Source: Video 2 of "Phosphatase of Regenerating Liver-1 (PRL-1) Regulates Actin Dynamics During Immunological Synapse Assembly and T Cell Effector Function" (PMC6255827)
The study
The authors examine the expression, location and function of the small phosphatase PRL-1 in human CD4 T cells when they are activated and form an immunological synapse, the organised contact between a T cell and an antigen-presenting cell.

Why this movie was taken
It is one of two live confocal examples used to follow PRL-1 in a T cell meeting an antigen-presenting cell. A Jurkat CD4 T cell co-expresses GFP-PRL-1 (green) and CD3ζ-mCherry (red; CD3ζ is a T-cell receptor complex subunit). Overlap of green and red looks yellow or orange. The partner is a Raji B cell loaded with the superantigen SEE and labelled with the dye CMAC (blue). Cells were imaged at 37°C on poly-L-lysine-coated glass. Left panel: merged fluorescence; right panel: transmitted light. One frame every 10 s, with the clock printed top left (0 to 510 s). Scale bar 10 µm.

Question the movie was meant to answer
Where are PRL-1 and CD3ζ in the T cell while it interacts with the B cell, and does either distribution change over time?

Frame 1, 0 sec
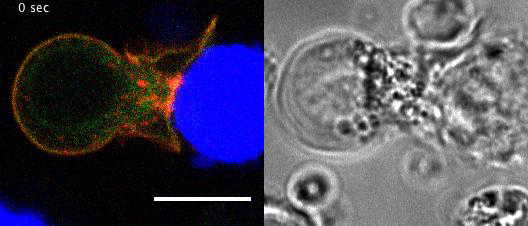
A Jurkat T cell is already engaged with a Raji B cell, so the clock's zero is the start of filming rather than first contact. From other work, SEE bridges MHC class II on the B cell to Vβ8 T-cell receptors on Jurkat. The CD3ζ chains are then phosphorylated by Lck, actin spreads the T-cell membrane over its partner, and the centrosome swings toward the contact, bringing endosomes that deliver more receptor (PMC6616304). PRL-1 is a farnesylated phosphatase with a basic tail; it sits on plasma and endosomal membranes and exchanges quickly with a cytosolic pool (PMC7793866). The movie asks whether it follows the receptor at the synapse.

The T cell is strongly polarised: its nucleus, the dark region without either marker, fills the rounded rear, while a neck crowded with granules and vesicles in transmitted light faces the B cell. Thin membrane extensions reach along both flanks of the B cell, probably actin-driven. CD3ζ is already concentrated in the middle of the contact and in puncta behind it, probably endosomes. GFP-PRL-1 is polarised too. It is about 1.8 times as bright at the contact as on the rear membrane, against roughly threefold or more for CD3ζ, and a dense grainy pool, slightly brighter than the rear membrane, fills the neck just behind. That pool adds to the contact signal, but a distinct PRL-1 edge still stands above it.

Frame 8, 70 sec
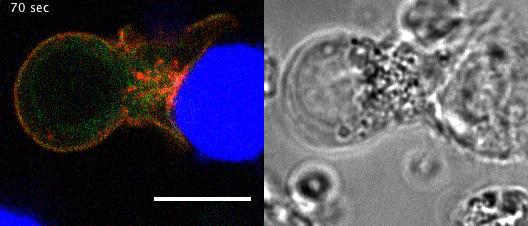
The T cell keeps remodelling its grip on the B cell while the receptor-rich centre of the contact holds. The spike along one flank broadens into a sheet whose tip bends away from the B cell, and the opposite extension shifts along the B-cell surface. A membrane loop rises at the shoulder of the neck by about 20 s and has mostly shrunk by 70 s. The cytoplasm behind the sheet looks clear of granules in transmitted light, as expected where a dense actin network excludes organelles, so TCR-driven Arp2/3 actin assembly is the probable motor.

CD3ζ stays strongest at the contact, and its puncta now form a tighter group in the neck just behind it. This fits endosomes gathering around a centrosome near the synapse, although neither is labelled, and vesicles moving through the focal plane could contribute. PRL-1 stays enriched with the receptor: its signal at the contact holds near 1.8 times that of the rear membrane, and its dense pool still abuts the contact from behind. It also lines the moving extensions, where it can be about 1.3 times the rear level, so part of the contact signal may be a general preference for ruffling membrane.

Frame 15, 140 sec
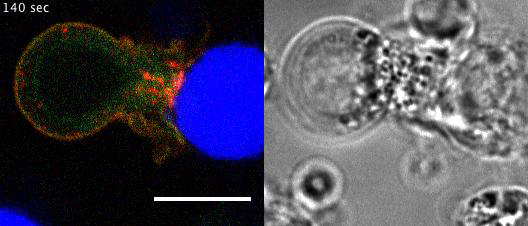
The T cell gives up part of its spread edge while holding the receptor-rich centre of the synapse. The bent sheet on one flank withdraws or leaves the focal plane between about 80 and 120 s, leaving only a low ruffle and a faint trace. The opposite extension stays straight until about 110 s, then its tip folds into a ruffle that leans away from the B cell, as expected where peripheral actin loses adhesion and flows back. By 140 s the ruffle is separate from a straight edge that still lies along the B cell.

Granules now enter the formerly clear zone near the contact, and the marker-free nuclear region tapers into the neck. Local thinning of actin, with dynein pulling organelles toward the synapse, could explain both, though neither is labelled and neck contraction could contribute.

CD3ζ stays concentrated at the contact, with puncta and short streaks close behind it, consistent with endosomes kept near the synapse. PRL-1 outlines the folding membrane and remains polarised to the contact at about 1.7-1.8 times the rear membrane. Its neck pool is as dense as at any time so far, about 1.3 times the rear membrane.

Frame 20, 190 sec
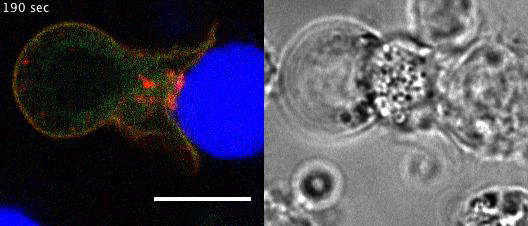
The T cell spreads again over the B cell, reversing its earlier partial retreat. On one flank, the straight edge lying along the B cell lengthens by roughly 2 µm and curves away at its tip, while the folded ruffle beside it fades by about 170 s. The cell therefore seems to replace the ruffle with an advancing adherent edge rather than lay it back down. On the other flank, the faint trace strengthens into a continuous membrane sheet along the same course, so part of that sheet had probably thinned or left focus rather than retracted.

As the edges spread, the granules pack into a rounded cluster and a clear zone begins to reopen behind the contact at 180-190 s. Granules entered when the edge folded and leave as it spreads, which supports exclusion by renewed actin assembly, although actin is unlabelled and focus could contribute.

CD3ζ holds at the contact, while its streaks in the neck gather into a compact cluster a few micrometres behind, probably endosomes near the centrosome. PRL-1 lines both renewed sheets, but its signal at the contact slips from about 1.7 to 1.4 times the rear membrane and its neck pool thins. The rear membrane barely dims, so PRL-1 is leaving this region or this plane rather than simply bleaching.

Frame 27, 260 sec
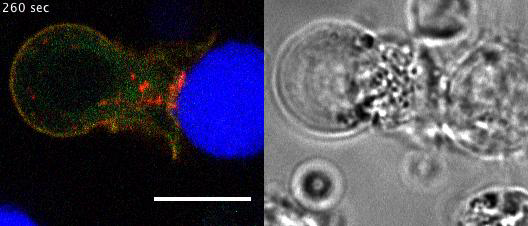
The T cell is remodelling both edges again while the receptor-rich centre of the synapse holds. On one flank a second spike splits from the sheet by 210-220 s, becomes an arch by 240 s, then fades to a low, faint veil, partly perhaps through loss of focus. The opposite sheet hugs the B cell until about 240 s, then its tip peels away and by 260 s folds outward, repeating the earlier ruffle. This recurrence suggests cycles of actin-driven protrusion, weak adhesion and retraction.

The granules stay back from the contact even as the edges retreat, and a dark band crosses the clear zone, perhaps a membrane fold. This weakens the earlier link between granule exclusion and edge spreading; a central actin network or microtubule-based transport could hold them back.

The CD3ζ cluster loosens into separate puncta, and by 260 s a broken line of them runs from near the contact toward the nucleus, possibly endosomes along microtubules. PRL-1 now parts from the receptor: its contact signal falls to about 1.2 times the rear membrane, while CD3ζ stays near threefold. The dense neck pool disperses to about 0.8 of the rear level, leaving the contact membrane as a thin line. Release into a fast-exchanging cytosolic pool or movement of the pool out of plane could each explain this.

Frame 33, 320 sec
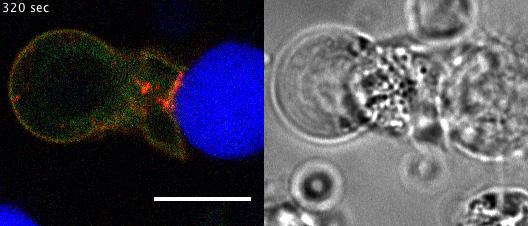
The T cell rebuilds its grip, filling out both flanks into broad lobes pressed against the B cell. The outward-folded sheet widens from about 280 s, shows two membrane edges by 290 s, then swings back until its tip rests on the B cell. On the other flank the thin spike fades, while an edge sloping from the shoulder of the neck meets the contact by about 290 s and bows into a lobe by 320 s. The earlier dark band tilts into this edge, supporting a membrane fold.

Both lobes exclude granules and have marker-poor interiors, as expected of actin-filled protrusions. One granule edges about 1 µm into the clear zone while the rest stay packed, so exclusion is incomplete.

The CD3ζ line resolves into two main foci, one a few micrometres back and one abutting the contact. Endosomes may be docking there, but fusion is not visible. PRL-1 outlines both lobes and partly returns to the contact, to about 1.4 times the rear membrane, as a crisp line against a neck pool that stays dispersed. Membrane-bound PRL-1 can therefore recover at the synapse without its earlier dense pool.

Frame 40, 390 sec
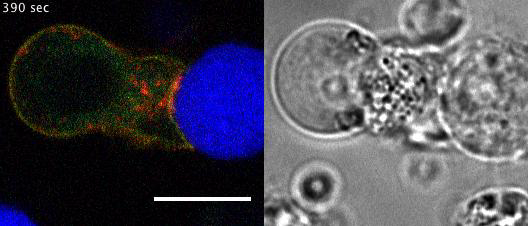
The T cell flattens its flanking lobes into a smoother, broader contact. The clear lobe on one flank briefly trails a tip outward at 330-340 s, then by about 360 s draws into a tapered wedge along the B cell that persists to 390 s. The opposite lobe becomes a shallow convex edge joining neck to contact. Local loss of actin pressure in the lobes, with continued adhesion at the edge, is a probable cause.

Granules loosen and their front advances by roughly 1 µm, narrowing but not closing the clear zone. This again suggests partial, reversible exclusion behind the synapse.

CD3ζ keeps its band at the contact. Smaller puncta gather around the neck focus from about 360 s, and by 390 s the focus abutting the contact has become an oblique streak joined to the band. Endosome separation or movement out of focus could explain this; receptor delivery is not shown. A few CD3ζ puncta also remain at the rear cortex. PRL-1 keeps a sharp line along the contact at about 1.5 times the rear membrane, continuous with the wedge's edge, and a thinner grainy signal fills the neck.

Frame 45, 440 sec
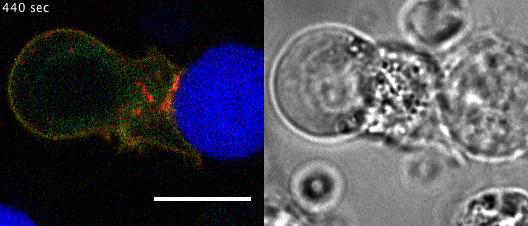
The T cell keeps its receptor-rich synapse centre while its edges loosen again. On one flank, the wedge first stretches along the B cell into a thin sheet, and from about 420 s its tip passes the point of contact and peels outward. At the same time, small ruffles and spikes gather at the base of that side of the neck. The opposite convex shoulder becomes angular by 430-440 s. Renewed actin protrusion with weak edge adhesion would explain both, as in the earlier cycles.

CD3ζ stays strongest at the contact. Behind it, one bright focus is elongated at 400-420 s, compact at 430 s and drawn out as a streak again by 440 s, with a weaker neighbour beside it, perhaps an endosome changing shape or turning. A separate straight rod appears among the granules, possibly a mitochondrion.

The granules continue their advance, so the clear zone narrows to a thin strip behind the contact although the edges are loosening on one flank. PRL-1 marks the sheet and is conspicuous in the basal ruffles. At the contact it rises to about 1.5-1.7 times the rear membrane, its strongest since about 160 s, while the neck pool stays thin. The synapse membrane has thus recovered PRL-1 more fully than the neck has.

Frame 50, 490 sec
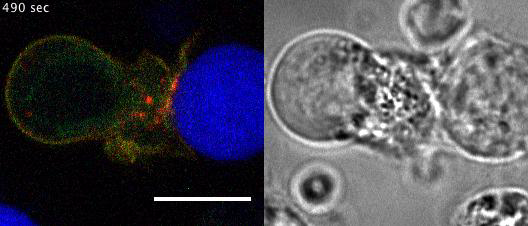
The T cell swaps its grip from one flank of the B cell to the other while the receptor-rich centre holds. The sheet that had peeled outward frays at its tip by 460 s and is mostly gone by 480-490 s, as the ruffles at its base swell into a lobe. On the opposite flank a thin spike emerges at 450 s, reaches roughly 4 µm by 460-470 s, then curves and broadens away from the B cell by 490 s. Local actin assembly on one side and retraction on the other would explain this, although focus may contribute.

The CD3ζ streak condenses by 460 s into a compact focus that persists with smaller neighbours, so endosome regrouping or reorientation looks likelier than lasting tubulation. The CD3ζ contact band frays on its neck side by 480-490 s, perhaps from membrane folding or nearby endosomes.

Granules remain close to the contact, so exclusion stays weak. PRL-1 marks the new spike and is bright in the swelling lobe, which reaches about 1.4 times the rear membrane, much like the contact itself. The contact signal slips from about 1.6 to 1.4 times the rear, so PRL-1 is by now shared between the synapse and a protrusion outside it.

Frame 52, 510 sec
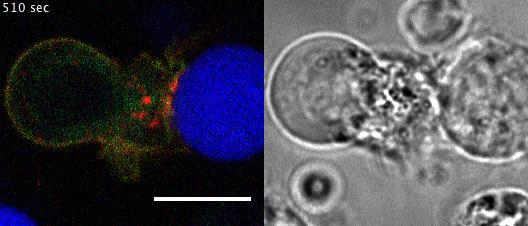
The T cell ends the movie still holding its receptor-rich synapse while its edges keep ruffling. The lobe at the base of the neck pushes out by roughly 2 µm, away from the B cell, so this protrusion is not following the B-cell surface; probably actin assembly spreads beyond the contact. On the opposite flank, the spike folds by 500 s and becomes a faint, looped ruffle by 510 s, partly perhaps through loss of focus.

The bright CD3ζ focus in the neck persists, and a neighbour that lay near the contact as a streak becomes a separate spot slightly farther back, more like endosome movement than fusion. The CD3ζ contact band splits into two adjacent patches by 510 s without its overall span shrinking clearly. Ring-like vesicles lie beside the contact, so granule exclusion remains weak.

PRL-1 shares the lobe and ruffle with CD3ζ. At the contact it ends near 1.4 times the rear membrane, still enriched but less than at the start, and its neck pool is no longer denser than the rear membrane. CD3ζ stays above threefold at the contact. In this plane the receptor is thus the stable synaptic component, and PRL-1 enrichment is weaker and more changeable.

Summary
SEE links MHC class II on the Raji cell to the Jurkat T-cell receptor. From other work, the resulting signalling drives actin spreading and brings the centrosome and endosomes toward the contact. The T cell was already polarised at 0 s, with its nucleus at the rear and a granule-filled neck facing the B cell.

The T cell kept a CD3ζ-rich synapse centre throughout, while its edges repeatedly spread, folded and retracted. Edges loosened by 140 s, spread again by 190 s, folded at 260 s and became broad lobes by 320 s. They flattened by 390 s and peeled outward by 440 s. By 510 s a lobe protruded from the neck, away from the B cell. Actin assembly with changing adhesion is the probable cause.

Behind the contact, CD3ζ puncta, probably endosomes, clustered by 190 s, lined up at 260 s, scattered by 390 s and regrouped by 460 s. Granules came near the contact at about 120-170 s, stayed back from about 200 to 390 s, and came near again from about 400 s.

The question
Both proteins are enriched at the synapse, CD3ζ strongly and steadily, PRL-1 moderately and variably. CD3ζ at the contact stays about three times the rear-membrane level or more, and its band splits into two patches by 510 s. PRL-1 lies along the plasma membrane, including ruffles and lobes. At the contact it is about 1.8 times the rear membrane at 0-130 s, falls to about 1.2 at 200-260 s, returns to about 1.6 at 400-450 s and ends near 1.4. Its dense pool in the neck, about 1.3 times the rear membrane at first, thins to about 0.8 by 230 s and does not recover.

The movie answers the question for an established synapse. Frames at 0, 130, 260, 440 and 510 s show the changes best. Its limits are one cell, one plane and no filmed first contact. Part of the early PRL-1 signal at the contact comes from the pool behind it, and PRL-1 on protrusions can also reach about 1.3 times the rear. In the companion confocal movie, which does catch early contact, the PRL-1 pool travels from about 13 µm to about 4-5 µm from the B cell between 50 and 225 s and later dims. Together they suggest that the pool polarises within minutes and then disperses. Other work also finds PRL-1 delivered to the synapse (PMC7177812).

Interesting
1. The synapse centre persists while the edges cycle through protrusion and retraction. This could mean that central adhesion is stable while peripheral actin keeps probing. I am confident of the behaviour in this plane, less so of the mechanism. Fast volumetric imaging of LifeAct and labelled LFA-1, with Arp2/3 inhibition, would test it.

2. Granules are held back from the contact reversibly, but not always in step with edge spreading. A central actin network or microtubule transport could control their access; in killer T cells, granules reach the synapse where cortical actin is thin (PMC4448150). Confidence is moderate, because focus contributes. Imaging actin, the centrosome and lysosomes together, then inhibiting dynein or Arp2/3, would separate these.

3. PRL-1 uncouples from CD3ζ at 200-260 s, when its contact signal and neck pool fall while CD3ζ holds and PRL-1 on the rear membrane barely dims. The later return is at the contact but not in the neck. PRL-1 on the plasma membrane recovers from photobleaching in about 2 s, too fast for endosome delivery (PMC7793866), so local binding or membrane charge could set its level independently of the pool. Confidence is moderate, because the pool may have left the plane. Bleaching PRL-1 at the synapse in volumetric movies, with a membrane-charge probe, would test it. By contrast, CD3ζ loses about half its rear-membrane signal by 510 s, but mCherry bleaching can explain that, because CD3ζ at the contact also fades and was partly saturated at the start.

